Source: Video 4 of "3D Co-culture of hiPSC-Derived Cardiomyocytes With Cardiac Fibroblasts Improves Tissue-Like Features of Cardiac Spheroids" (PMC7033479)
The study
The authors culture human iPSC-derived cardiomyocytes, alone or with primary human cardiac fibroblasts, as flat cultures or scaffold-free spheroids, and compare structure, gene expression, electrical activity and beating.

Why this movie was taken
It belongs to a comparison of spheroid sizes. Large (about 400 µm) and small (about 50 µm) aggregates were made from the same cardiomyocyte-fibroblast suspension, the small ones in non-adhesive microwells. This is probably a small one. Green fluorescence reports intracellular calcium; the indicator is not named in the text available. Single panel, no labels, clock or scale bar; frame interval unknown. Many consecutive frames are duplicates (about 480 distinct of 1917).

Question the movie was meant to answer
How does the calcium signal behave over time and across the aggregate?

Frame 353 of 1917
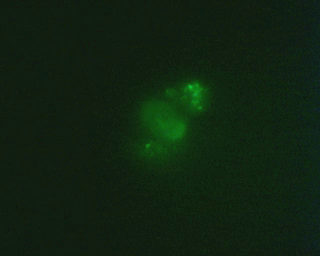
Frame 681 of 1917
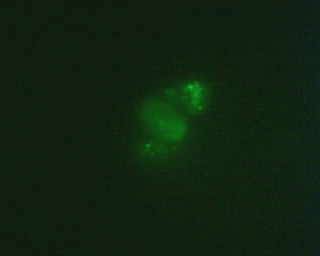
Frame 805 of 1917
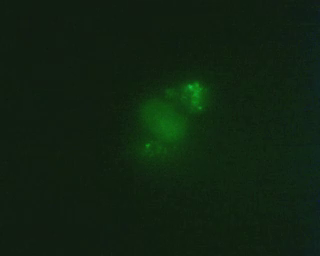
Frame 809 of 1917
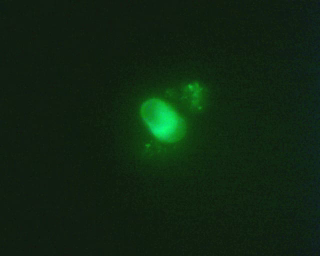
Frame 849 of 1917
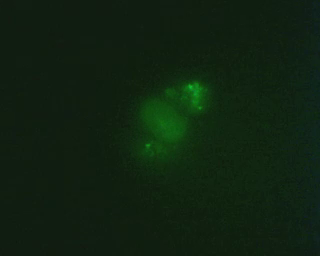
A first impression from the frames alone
Far-half delay shortens as the far half rests longer, resembling recovery-dependent conduction rather than a free pacemaker. I compared the delays in the notes with the time from the previous far beat to the nearest preceding leading beat. After about frame 120, far beats following a long rest (roughly 120 frames or more: around 331, 657, 810, 933, 1063, 1436, 1750) come 0 to about 10 frames after a leading beat. Those following a shorter rest (around 183, 463, 1173, 1293, 1490, 1594, 1849) come about 12 to 28 frames after one. The groups barely overlap. An independent pacemaker should also give long delays after long rests. The inverse relation is known from AV-nodal tissue, where delay depends on recovery, so a slow, recovering seam deserves more weight than the summary gave it. A far pacemaker captured once it is nearly ripe could look similar. Some leading beats after long rests fail (for example around frames 570-610), so recovery time is not sufficient. The early beat near 83 is an exception, in the faster regime. The pattern is post hoc, from about 14 events with delays read to a few frames.

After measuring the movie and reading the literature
Rested heart-cell cluster half follows its neighbour faster
In one tiny beating cluster, one half gives a calcium pulse regularly while the other joins only about every third time, and in 14 joined beats it followed sooner after a long rest than after a short one; why it does so, and whether the halves are electrically linked at all, is untested.

What cannot be settled comes first. Pacing, voltage imaging or separating the halves would decide the mechanism and cannot be done on a movie; the one statistical test specific to recovery-dependent latency was not significant. Everything below is one aggregate.

The aggregate has two calcium domains with a sharp seam. The upper-left half fired 49 times, about every 41 file frames; the lower-right half fired 16 times, on average every 122 frames.

The first reader's pattern is in the pixels. After frame 120, seven far beats with at least 120 frames of recovery start 0-10 frames after a leader beat; seven with less recovery start 12-28 frames after. The result is the same in 18 of 18 region and onset settings, and such separation arises in 1.1% of shuffled surrogates. One of 15 testable beats, at frame 79, breaks the rule; with it included p rises to 0.08.

The reader's reasoning needs two corrections. Recovery contains the delay with opposite sign, so two unrelated clocks give a correlation near -0.3; against that, the observed -0.74 has p of 0.016 to 0.044, but 0.27 for shifts within one cycle. And far firing becoming commoner with recovery (1 of 21, 6 of 14, 7 of 9) is just what independent trains give. In favour of a real link, the relation vanishes in reversed time, p 0.49, and a hazard model improves when the early leader cycle is added, though that window was chosen from the data. Fourteen beats are few: simulated recovery-dependent conduction is detected only about half the time.

I therefore favour, at about 60%, some influence of the leader on the far half. Slow transmission and capture of a slow far pacemaker are not separated: a weakly coupled pacemaker reaches the observed correlation in up to 11% of simulations, against 2-3% uncoupled. A wholly independent far pacemaker remains at about a third: there is no overall phase locking, and leader intervals are unchanged by far beats. The longest delays, perhaps 280 ms, would be odd for fast conduction, but the paper's co-culture spheroids have long action potentials and slow upstrokes, which makes late triggering possible.

The paper reports 'non-synchronized calcium release events' in small aggregates, but plots only the large spheroid, whose regions beat together. The nearest paper opened shows step delay and block across fibroblasts between fused spheroids. What remains new is the dependence on rest, a modest and unproven addition.

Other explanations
1. Captured or modulated far pacemaker (about 28%, inside the 60%). For: far hazard rises with age (log-likelihood -62.6 to -49.5); a weak bump (0.15) in a threshold-pacemaker simulation gives mean rho -0.43 and rho <= -0.74 in 9-11% of runs vs 2-3% uncoupled. Against: only 1-4% also keep delays <= 28.5; stronger bumps and other kick models do no better than no coupling.
2. Fully independent far pacemaker (about 33%). For: gives rho about -0.3 by arithmetic; reproduces success rising with recovery (11/50/85% vs observed 1/21, 6/14, 7/9); no Rayleigh locking (p 0.5); largest phase gap p 0.08; leader intervals the same with (41.5) and without (40.4) a far beat. Against: rho p 0.016-0.044, separation p 0.011, absent in reversed time. The reader's argument that an independent pacemaker should give long delays after long rests is wrong for R as defined.
3. Spontaneous calcium wave in the far half (about 5%). For: seam-first appearance. Against: spread in about 1 frame, 15 of 16 transients large (71-136 grey levels; frame 1489 only 33).
4. Bleed, motion or frame duplication (about 2%). Bleed is about 10%, frames are distinct, result holds in 18 of 18 ROI settings.

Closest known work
Nearest: PMC5929561 (opened): fused cardiac spheroids; action potentials cross a fibroblast spheroid with a step delay (102 ms vs 6 ms) or fail in 9 of 35. Same: step delay and block between myocyte domains. Differs: voltage, paced, no recovery-delay curve in the passages read. What is left as new: delay falling with rest, at a seam inside one small aggregate, n=14 beats.
PMC3123623 (opened): myocytes linked by fibroblasts show delays up to 11 ms and sometimes lose synchrony. Differs: much shorter delays, no dependence on rest.
PMC12900431 (opened): phase response curves of hiPSC-CM spheroids, modulated parasystole with conduction delay; this is the capture rival. Differs: optical pacing of one oscillator.
PMC7210299 (opened): hiPSC-CM clusters with conduction delays and non-synchronous excitation, in monolayers.
PMC10154624 (not opened, abstract): electrotonic step delays at AV-node and Purkinje boundaries. Recovery-dependent AV-nodal delay is established knowledge.

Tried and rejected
Plain Spearman p (0.002) rejected because R and d share a term. Rising success with recovery rejected as evidence of coupling: independent surrogates do the same. A check hazard fits discarded: rounding let a beat count as its own predecessor; refitted in a check. Kick models in checks did not raise rho toward the observed value. Hazard interaction: not significant. Rayleigh locking: none. Retrograde effect on leader interval: none. Amplitude vs far interval: rho 0.13, none. Seam-to-distal lag grows with delay (rho 0.55, p 0.03) but is below sampling, not relied on. Searches 18-21, 25-27, 31, 32 gave no closer match.

